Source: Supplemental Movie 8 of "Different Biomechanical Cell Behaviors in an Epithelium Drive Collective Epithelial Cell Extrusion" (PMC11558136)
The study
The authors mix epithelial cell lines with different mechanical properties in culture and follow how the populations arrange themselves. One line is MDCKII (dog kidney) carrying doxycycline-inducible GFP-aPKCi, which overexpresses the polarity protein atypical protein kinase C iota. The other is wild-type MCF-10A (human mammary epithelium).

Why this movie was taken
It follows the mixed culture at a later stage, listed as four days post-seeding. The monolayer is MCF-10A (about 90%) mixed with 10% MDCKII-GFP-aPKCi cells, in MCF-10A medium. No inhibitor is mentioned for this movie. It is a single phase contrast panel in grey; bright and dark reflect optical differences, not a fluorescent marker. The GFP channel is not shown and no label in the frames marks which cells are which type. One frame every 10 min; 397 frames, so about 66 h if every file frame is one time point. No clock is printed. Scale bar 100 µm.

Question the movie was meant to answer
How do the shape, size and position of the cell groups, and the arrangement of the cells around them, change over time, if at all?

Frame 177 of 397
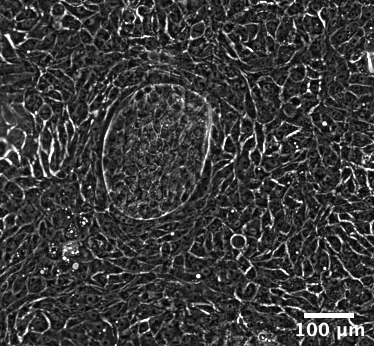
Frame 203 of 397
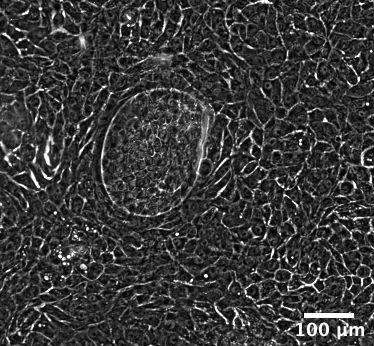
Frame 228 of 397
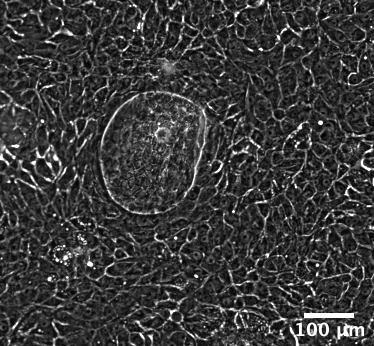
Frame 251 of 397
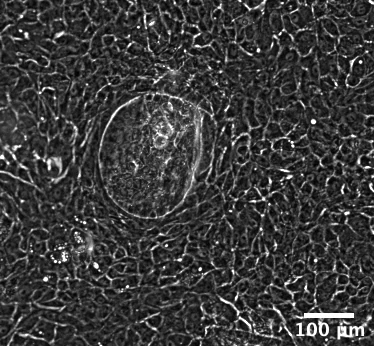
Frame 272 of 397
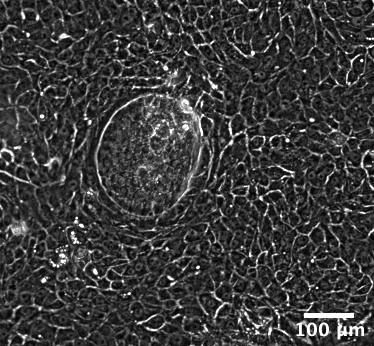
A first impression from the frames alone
The flank that retreats faces disordered polygonal neighbours, while the still flank faces aligned layers. The island shrinks mainly from its right side. Elongated surround cells lie parallel to the left and upper-left border throughout, while cells beyond the right flank become polygonal and only intermittently aligned. If squeezing by wrapped cells drove the shrinkage, the wrapped side might be expected to move most; the reverse is seen. One possible reading is that aligned layers act as a stiff retaining belt and the less ordered side lets the border move. Another is that the island contracts toward an anchored left side and the right neighbours simply fill the space. This correlation was noted only in pieces and bears on the unresolved cause of shrinkage.

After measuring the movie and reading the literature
Island shrinks one-sidedly; the cause stays untested
In one film, a patch of kidney cells in a breast-cell sheet shrinks almost entirely from its right and lower sides while its left edge stays put, yet for most of that time the cells just outside the retreating right edge are nearly as well lined up with it as those beside the still edge.

No test here can show cause: forces, cuts, cell height and many islands are missing. What follows is motion and orientation in one island, with one partial repeat.

The island of MDCK cells shrinks one-sidedly. Between frames 177 and 397 the right moved inward 64 µm, the lower right 72 and the bottom 62, while the left stayed within 8 µm (contours). Sheet drift is a few pixels and cannot produce this. The asymmetry was present before the stated window: 66 v 6 µm over frames 61-177.

The claimed contrast between neighbours is overstated. From frame 177 to 339 surround cells are equally aligned with both borders at 30-60 µm (0.36 each), nearly so at 10-30 µm (0.41 v 0.46), and well above the far-field average of zero. Layers parallel to the right border are visible at frames 228-305. After frame 340 the right is clearly lower close to the border. Over the whole window the left is higher in all three bands, but by only 0.04-0.07.

Around the perimeter, retreat and low alignment go together weakly. The sign is negative in 14 of 15 overlapping tests, but few stand out from rotated maps, and one test of earlier alignment is opposite in sign. After frame 177 the near-border link is at least as strong when retreat comes first as when alignment does, which suits alignment being a by-product.

Inside the island, leftward speed falls from right to left in frames 229-340, so the body shortens toward a still side. I infer contraction toward an anchored left, in line with the paper's tensile stress and dewetting account, at about 50%. Against this, neighbours at times move as fast as or faster than the edge, suggesting a push; in 102-176 they barely followed; and in 341-396 speed peaks mid-island.

Movie 11, the only other testable movie, retreats most where neighbours are unaligned, strongly beyond 30 µm (rho -0.89) but not nearer. Uneven retreat is therefore seen in 2 of 2 shrinking islands, a strong link with alignment in 1 of 2. The retaining belt is neither shown nor excluded.

The paper reports alignment, confinement and shrinkage; Fig 2D appears to show this island but the one-sidedness is not discussed. The nearest outside paper opened describes fibroblast rings that compress and bud cancer-cell clusters. What is new is only the sector-by-sector description: a small addition to a known process.

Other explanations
1. Right-hand sheet pushes (about 23%). For: inflow far outside the right flank, 7 µm/h in 61-101 and about 1 µm/h in 229-288. Against: outside inflow beyond 60 µm falls to 0.3-0.6 µm/h in 289-340 and about 0 in 341-396 while the border still retreats. Density was not measured.

2. Aligned layers form a retaining belt (about 15%). For: left higher than right in all bands over 177-397; negative sign in most correlation tests; two prior-alignment tests rank 1 of 24; Movie 11 rho -0.8 to -0.9 beyond 30 µm, already present in frames 1-8. Against: equal alignment at 30-60 µm in 177-339 while only the right retreats; the band that works differs (inner here, outer in Movie 11); one prior test is +0.47; the lag order is the wrong way round here.

3. Alignment falls only because a retreating adherent edge draws neighbours out radially (about 10% as a sole account; compatible with the best reading). For: late loss on the right, lag order. Against: Movie 11's pattern is there in frames 1-8.

4. Drift (under 2%).

5. The hazy patch at the left frame edge could align and hold the cells between it and the island; an untested confounder of this one field.

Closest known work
PMC11558136 (source, opened): same island and same alignment, shrinkage and contractility account. Left as new: uneven retreat measured by sector, and a local comparison with neighbour alignment.

PMC10618488 (opened, keyword passages only), nearest outside paper: fibroblasts align parallel to the border of a cancer-cell cluster, form a contractile ring, compress it and cause budding. Same sequence of alignment then budding. It differs in cell type and uses circumferential averages in the passages read; there aligned cells compress rather than passively restrain.

Not opened, abstracts only: PMC8786814 (theory of finite monolayers with traction and contractility), PMC4309897 and PMC4510701 (epithelial gap closure). Six earlier searches plus a check were title/abstract searches, so failure to find a local test is weak evidence of novelty.

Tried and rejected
Automatic contour of Movie 11 ran outside the island and used a wrong scale: discarded, replaced by hand contours at frames 1 and 48 with 137 px = 100 µm. Debris tracking returned nothing, so sheet PIV was used for drift. Drift rejected. Dropping the upper-right corner left -0.55, -0.21, -0.50, so the corner alone does not make the negative trend. Earlier statement that prior alignment never predicts retreat was too strong and is withdrawn: 2 of 15 overlapping prior tests rank 1 of 24. Some radial PIV bins inside the left edge are noisy (-2.2 and +4.6 µm/h in adjoining bins) and were not used. Cell density and polygonal shape were not segmented.

